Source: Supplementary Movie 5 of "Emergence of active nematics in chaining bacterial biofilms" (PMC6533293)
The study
The authors film B. subtilis growing from single cells on agar, comparing a strain whose divided cells stay attached in chains with one that does not chain, and combine this with electron microscopy and simulations of growing elastic filaments.

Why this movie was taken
It is the non-chaining comparison, grown under the same conditions as the chaining strain. Strain BAK51 (derived from the wild isolate 3610) carries Pveg-sfGFP, which makes the cells fluoresce, and a mutated flagellin gene (hagA233V) to remove swimming. It also carries a Phag-mKate2L reporter; the channel is not stated, but the greyscale signal is presumably GFP. Cells grow on 1.5% agar at 21 °C without a cover glass. Single panel, fluorescence stereomicroscope (not confocal), one image every 15 min; the printed clock (h:min:s) runs from 00:00:00 to 16:30:00. Exposure was adjusted to colony size, so brightness may not be comparable between frames. No scale bar.

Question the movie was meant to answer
How does a colony of this non-chaining strain grow on agar, and how are its cells arranged, inside and at its edge, over time?

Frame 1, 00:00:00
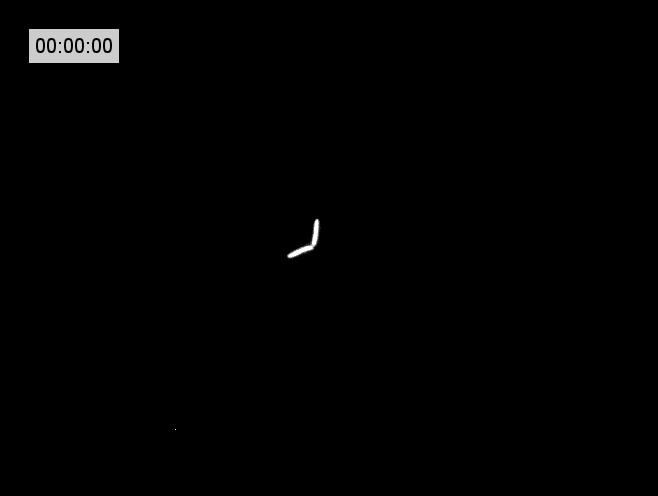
Each *Bacillus subtilis* cell here is a stiff, walled rod that grows by inserting new peptidoglycan along its sides and then divides across its middle. Division alone does not free the daughters. In this species, autolysins, notably the SigD-controlled LytF, must cut the wall they share; when these enzymes are scarce, sisters stay linked as chains. BAK51 is the non-chaining comparison, so its daughters should come apart and be able to slide, rotate and pack as separate rods. Because the flagellin mutation removes swimming, colony expansion should come mainly from growing cells pushing on one another, resisted by friction and adhesion to the agar. With no cover glass, cells can also pile upward. The experiment asks how short, unlinked rods order themselves inside the colony and at its edge.

The colony now consists of two GFP-bright rods of similar length, touching end to end at a wide angle with a slightly dimmer junction. They are probably sisters that have recently divided and hinged around a remnant of shared wall, although one frame cannot exclude two cells that landed together. Either rod could also hide a septum too thin to resolve. Surrounded by bare agar, they have no neighbours to press against, so their arrangement so far reflects only division and contact with the surface.

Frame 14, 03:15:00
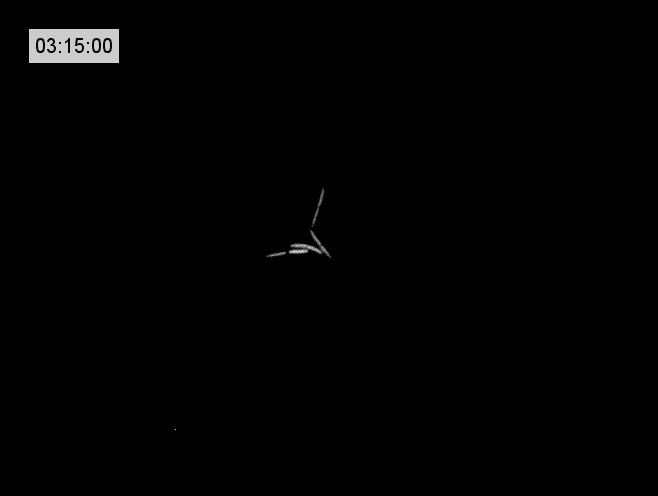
The four daughters of the founding pair have separated enough to hinge and slip past one another, turning an end-to-end line into a small, partly side-by-side cluster. By about 1 h both rods show a midcell gap, consistent with septa, which may have been hidden earlier by bright signal. Within the next half hour one pair slides into overlap while the other kinks at its junction, and the inner cell of that kinked pair then swings its free end outward.

Elongation against surface drag probably compresses these junctions until they give way at the weakened wall, whereas a firmly linked chain would have to bend. In other rods, *E. coli* and *Pseudomonas*, stronger adhesion at one pole also drives daughters to rearrange (PMC5856753); this movie cannot separate the two causes. Combined cell length has grown roughly 2.8-fold, implying a doubling time near 2.2 h, plausible at 21 °C. A second round of division is under way: one outer cell has split in two, with its inner daughter lying parallel to a neighbour, and the other outer rod and its inner sister show new midcell gaps. The lower brightness probably reflects exposure, not GFP loss.

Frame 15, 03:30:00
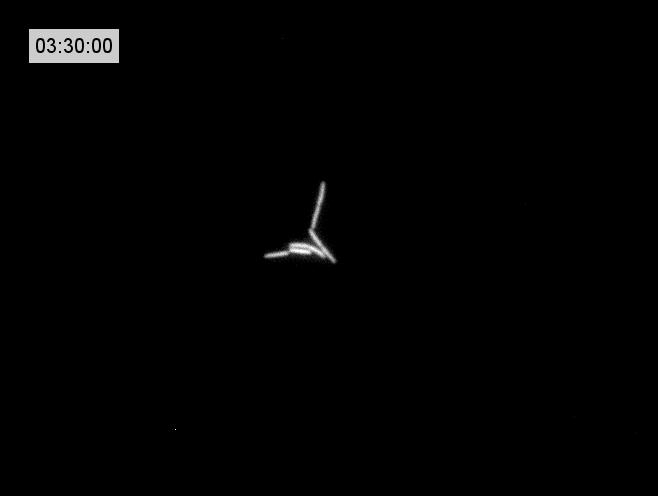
The cells mainly keep elongating and settling against one another in this short interval, and no new separation is visible. The clearest rearrangement is in the short inner daughter of the recently divided pair, which has pivoted by several degrees so that it now lies flush along its curved neighbour. Its junction with its sister probably acts as a hinge, while growth and contact, perhaps with capillary attraction through the thin surface liquid, draw the rods side by side. The neighbour remains bowed; a walled rod probably bends like this when drag or contact resists its lengthening, although an unresolved septum could let two shorter cells form the same curve.

The outer ends of the upper and lower cells reach farther onto bare agar, consistent with growth, but the brighter exposure exaggerates length and narrows gaps. The upper rod's midcell gap survives as a shallower dip at the same place, as does the one in the inner rod below it, so both are probably still divided at a septum. Their halves have not yet hinged apart.

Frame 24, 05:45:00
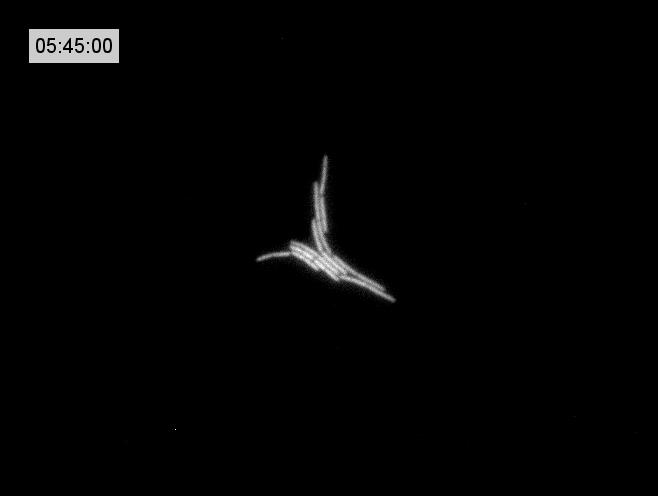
The colony now turns growth into side-by-side bundles, because newly divided cells break line and slide past their sisters or neighbours. In the upper arm, the midcell gap deepens by 04:00. By 04:30 the lower half has slipped beside the cell below, confirming that this rod had divided. The remaining outer cell then divides in turn, and by 05:30 its inner daughter lies beside a neighbour. After 04:30 this arm's tip barely advances: overlap takes up the new length and the arm thickens. The far left cell's inner daughter is similarly drawn into the core, leaving one slightly bent rod outside, while the lower right arm keeps lengthening as two lanes of rods.

Growth against drag probably buckles each weakened junction, and lateral contact, perhaps with capillary attraction, then aligns the freed rods. Roughly sixteen cells now form three arms meeting in a tightly aligned core. Their combined length has about tripled since 03:30, a doubling time near 1.4 h, so growth has sped up from the earlier 2.2 h and the cells have probably left lag. The curved neighbour has also resolved into separate cells, so a hidden septum may have contributed to its earlier bend.

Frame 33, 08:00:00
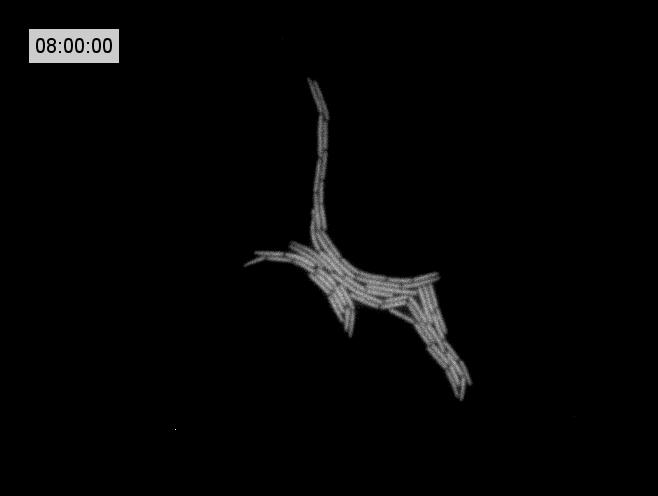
The colony is expanding as small aligned rafts that hinge against one another, because its unlinked cells can slide and rotate at their junctions. The upper arm's tip hardly moves until 06:30, while its outer cells come level side by side. That two-lane column then lengthens quickly, and by 08:00 its end pair has kinked together where both lanes have junctions. In the lower right arm, daughters slip alongside one another, and by 07:00 they have built blocks several cells wide with septa or cell ends in register. By 08:00 such a block has swung steeply away, and some ends meet the flank of the adjoining bundle.

Growth-driven compression probably buckles these weak transverse seams. A cell that hinges out beneath the core at 06:15 likewise seeds a side branch. Most rods remain resolved, suggesting a largely single layer.

Covered area has grown roughly threefold in 2.25 h, a doubling time near 1.4 h, so the faster growth reached in the previous interval is maintained.

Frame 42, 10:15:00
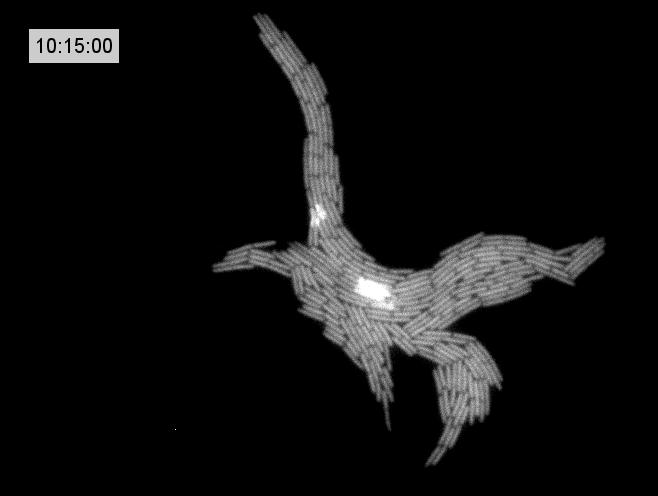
The colony is beginning to grow upward as well as outward. At 09:45 a much brighter spot, no longer than a single cell, appears deep in the core; it then roughly triples in area every 15 minutes. A second spot is just visible at the base of the upper arm by 10:00 and strengthens by 10:15. Overlapping cells probably add their GFP signal here. The patch spreads too fast for division alone, so more cells are probably being squeezed out of the first layer where growth pressure cannot escape sideways; higher GFP expression seems less likely. In *E. coli* colonies on agar, cells pushed up near the centre also start the second layer while the rim stays one cell thick (PMC3498271). Saturation hides how the raised cells are oriented.

At the edge, unlinked blocks keep hinging. The block that had swung steeply away rotates back and lies along the main bundle by 09:00, building a broad right arm that lengthens and kinks near its tip by 10:15. The upper arm thickens from two lanes to about five or six as daughters slide abreast, with many cell ends in register. Covered area has again grown roughly three- to fourfold, so expansion remains fast.

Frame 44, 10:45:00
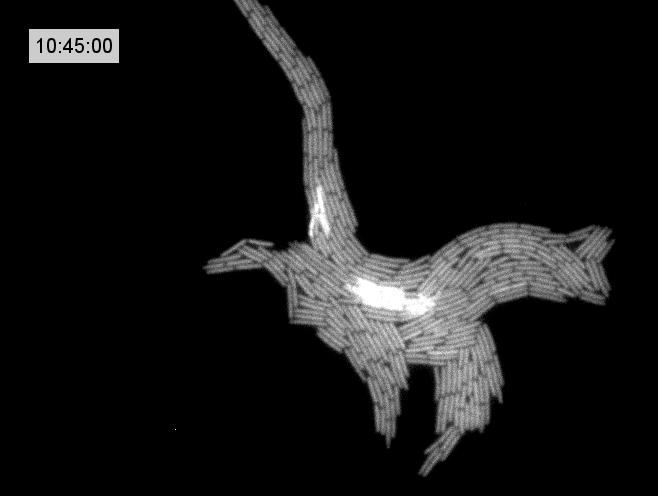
The second layer is spreading preferentially along the local cell axis. The bright core patch about doubles in length in 30 minutes, mainly toward the right arm, while the upper arm's patch lengthens into a narrow fork. Growth alone would add about 30% in that time, so neighbouring cells are probably also being squeezed upward where crowded rods are compressed end-on. Saturation still hides how the raised cells are packed.

The right arm shows where such compression could come from: its tip barely advances while its body thickens and bows into an arch. Drag probably resists outward sliding, so growth is taken up by bending, with short rods turning at their end-to-end junctions. At the tip, the kinked block steepens by 10:30, then cells splay into two groups. The lower right arm's neck is now pressed against the right arm, closing the cleft between them but leaving differently oriented domains. The colony thus fills inward gaps by packing rafts together, while small misaligned groups still project at its edge.

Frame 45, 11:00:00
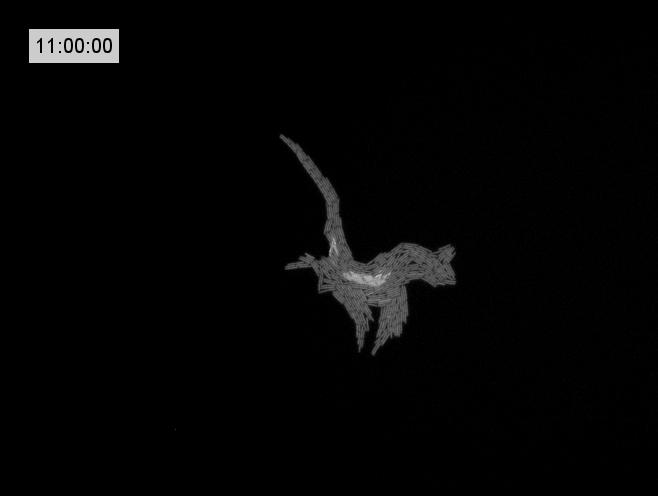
The colony has not shrunk: the field was widened to roughly 0.4 times the earlier magnification and exposure reduced. Allowing for that, the core patch lengthens only by about a tenth to a fifth, little more than growth alone could supply, so the rapid recruitment of the previous half hour is not clearly continuing. With less saturation, the patch resolves into separate elongated rods, mostly lying along the core and turning obliquely toward the right arm. Raised cells therefore probably lie nearly flat and largely follow the order beneath them. Their brightness, roughly twice the single layer's, fits two overlapping cells, although exposure and display are not calibrated.

Bundles also keep buckling at cell junctions. The upper arm's side lane juts out at a sharp corner just above its raised patch, while the right arm's arch sharpens and a small block pushes out of the notch at its base. Growth pressure is thus probably relieved by both sideways hinging and upward escape. The lower right arm leans toward its neighbour, narrowing the open cleft between them.

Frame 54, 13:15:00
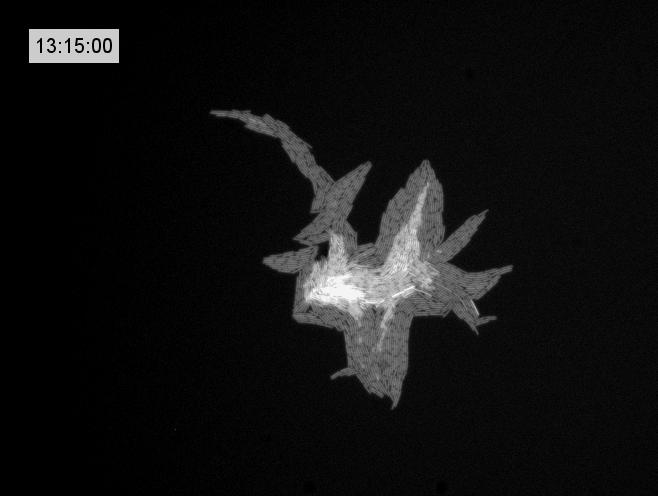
The colony now turns buckled seams into new outgrowths. The right arm's arch sharpens to a peak by 11:30, then its limbs fold together into a broad pointed lobe. The upper arm's corner likewise kinks outward by 11:45 and extends as a tapered raft, leaving a zigzag by 13:00. Short rods probably rotate at the weakened seam, then keep elongating along their new axis, so each fold becomes a finger with cells aligned along its flanks and ends exposed at its tip.

Neighbouring lower arms seal their cleft by about 12:00, making one broad lobe. The raised patches join by 11:30, and the second layer later reaches nearly to the right lobe's tip along its midline; a thinner raised streak appears in the lower lobe by 13:00. Folding and merging probably concentrate compression there. The brightest left core may hold a third layer, though saturation hides its order. Covered area has grown roughly threefold, mostly still as a single-layer margin.

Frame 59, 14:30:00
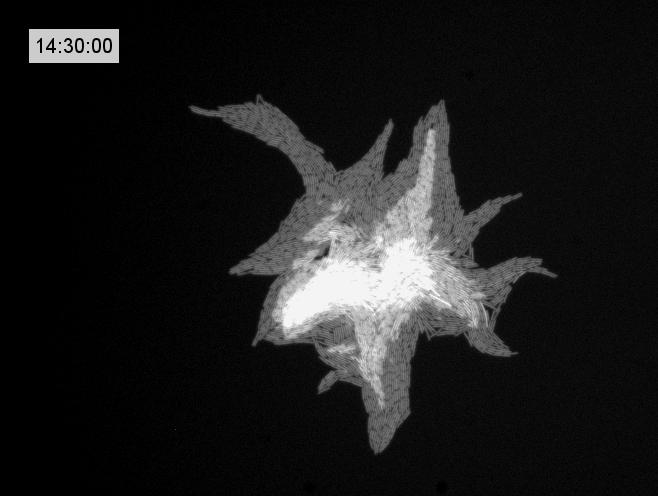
The colony is now thickening faster than it spreads: its footprint grows about 1.7-fold, while the brightest core expands roughly eightfold. Single-layer brightness changes little, the second layer stays about twice as bright, and the core exceeds both, so this supports the suspected third layer. A second thick area develops at the base of the right lobe by 14:00 and fuses with the left core by 14:30. Central cells probably find it easier to be squeezed upward than to push the surrounding colony outward. Saturation hides the interior, but rods fan out at several angles along the core's upper margin, suggesting that deeper layers guide their alignment less strictly.

The second layer still follows lobe axes. It tracks close behind the advancing right tip, and two streaks in the lower lobe lengthen and merge. In the upper arm it bends sideways by 13:45, then spreads raggedly into the left lobe.

Below, rafts widen and seal their clefts. Above the core, a patch of bare agar trapped between the left lobe and the upper arm's base shrinks steadily and is almost filled by 14:30. The long upper-left arm mainly gains lanes, while the margin stays single-layered with narrow, often curved tips.

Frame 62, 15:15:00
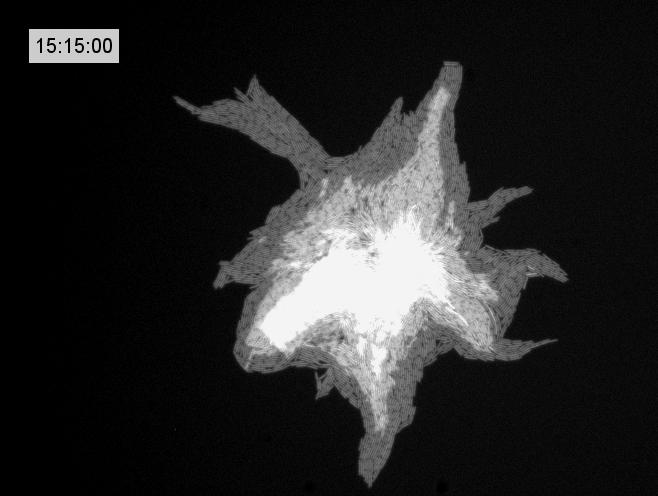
The colony is joining its separate raised tracts into a broad second layer. Above the core, the left lobe's ragged patch and the upper right lobe's streak widen toward each other and meet by 15:15. Small raised clusters also appear ahead of the front by 15:00. The upper layer therefore probably advances both by spreading from established patches and by new local escapes from the crowded first layer. Raised rods mostly lie along the lobes, but fan outward around the core.

The saturated core slightly more than doubles in area while the footprint grows by roughly a third. It reaches close to the lower left margin and along the lower arm's midline, so thickening is probably following the tracks of the second layer.

At the edge, rafts still rearrange: the small upper finger merges into the neighbouring lobe as their cleft fills, the left tip kinks into a stepped edge after 14:45, and the lower right finger lengthens and swings outward. Short unlinked rods thus keep hinging even as the interior fills in; the gap beside the core is no longer visible.

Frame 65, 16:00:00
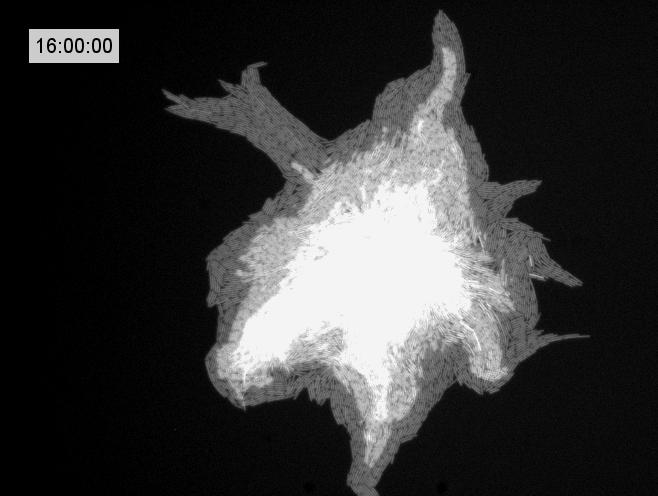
The colony's multilayered core is becoming one compact mound. Its saturated area roughly doubles in 45 minutes, while the footprint grows by about a third, slightly undercounted because the lower tip leaves the field. Single-layer brightness stays similar, so added cell layers explain this better than exposure. The fan-shaped notch in the core's upper margin shrinks by 15:30 and is nearly gone by 16:00, as thickening pushes up into the joined second layer. Bright clusters ahead of this front appear and are overtaken, again suggesting that growth pressure lifts cells locally as well as spreading the layers.

The second layer also starts anew: an isolated raised streak appears at the base of the long upper-left arm by 15:45 and lengthens, perhaps where the arm is squeezed between its base and the surrounding colony.

At the edge, the small fingers beside the left and lower lobes merge into broader margins. The upper lobe advances but bends into an S, and its raised tract bends with it, so both layers probably buckle together.

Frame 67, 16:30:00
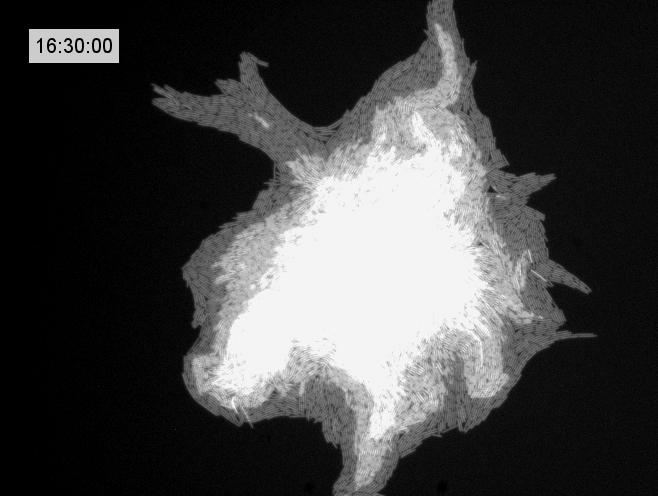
The colony's multilayered mound now overruns much of the second layer, while a thin single-layer apron keeps spreading around it. The saturated core grows by about 60% in 30 minutes, mainly toward the upper lobe, and covers about half of what was second layer at 16:00. The footprint gains only about a fifth, undercounted because two tips leave the field. Central growth therefore still goes largely upward.

The raised streak at the upper-left arm's base joins the main second layer by 16:15. Farther out, a new bright spot appears and by 16:30 is a short streak along the arm's axis, probably a cell tipped up by crowding and then lying along its neighbours. The upper lobe's raised tract folds into a sharper bend.

At the edge, the small fingers between the lower lobes merge by 16:30, and the lower right spike's base is engulfed. Short rods remain locally aligned in differently oriented patches rather than forming long continuous strands, consistent with daughters that separate, though saturation hides the core's order.

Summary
*B. subtilis* rods lengthen and divide, and in this non-chaining strain the sisters soon come apart, so growth pressure turns into sliding, hinging and packing of short cells. Two founding rods (00:00) became about sixteen cells in three arms by 05:45, as daughters slipped alongside one another. Aligned rafts then lengthened, kinked at cell junctions and swung against their neighbours. At 09:45 a brighter patch, probably a second layer, appeared in the core, followed by one in the upper arm, and these spread along the local cell axis (10:45). Growing cells were probably squeezed upward where drag kept the colony from sliding outward. From 11:15 to 13:15 buckled arms became new fingers while other clefts sealed. After 13:15 the core brightened beyond the two-layer level into what are probably three or more layers, and it expanded much faster than the footprint. By 16:30 this mound had overrun much of the second layer, leaving a single-layer apron with pointed lobes.

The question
The movie answers this partly. Growth and edge arrangement are clear: the colony spreads as rafts of short, side-by-side rods that slide, buckle and merge, then thickens from the centre (05:45, 10:45, 14:30). At the edge, cells lie along finger flanks, expose their ends at tips and form a jagged, shifting margin rather than long continuous strands (10:45, 16:30). In a companion movie of a chaining strain, long strands instead fold into smooth, rounded loops at the margin, though at another scale. Inside, the single layer is a patchwork of differently oriented domains, and raised cells mostly lie nearly flat along lobes but fan out around the core. Saturation hides the thick core's order, especially at 16:30. This is one colony.

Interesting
1. The second layer tracks lobe midlines and bends with them (10:45, 14:30, 16:30). First-layer cells may guide raised ones, or compression may peak along midlines. I am fairly sure of the pattern but not its cause. Confocal tracking with measured cell orientations, on agar of different stiffness, would test it.

2. Cell ends often line up across neighbouring lanes, and arms kink at such seams (08:00, 10:45). Related cells dividing in near synchrony could build weak transverse hinges. I am moderately sure of the link. Lineage tracking with a membrane dye could show whether aligned septa predict kinks.

3. Growth seems to speed up early: combined cell length doubled in about 2.2 h up to 03:15, then in about 1.4 h by 05:45, close to the later covered-area doubling of 1.2–1.4 h (05:45–10:15). The cells may be leaving lag, though gaps and exposure affect these estimates. I am moderately sure. Single-cell elongation rates at fixed exposure, starting from pre-acclimated cells, would test this.

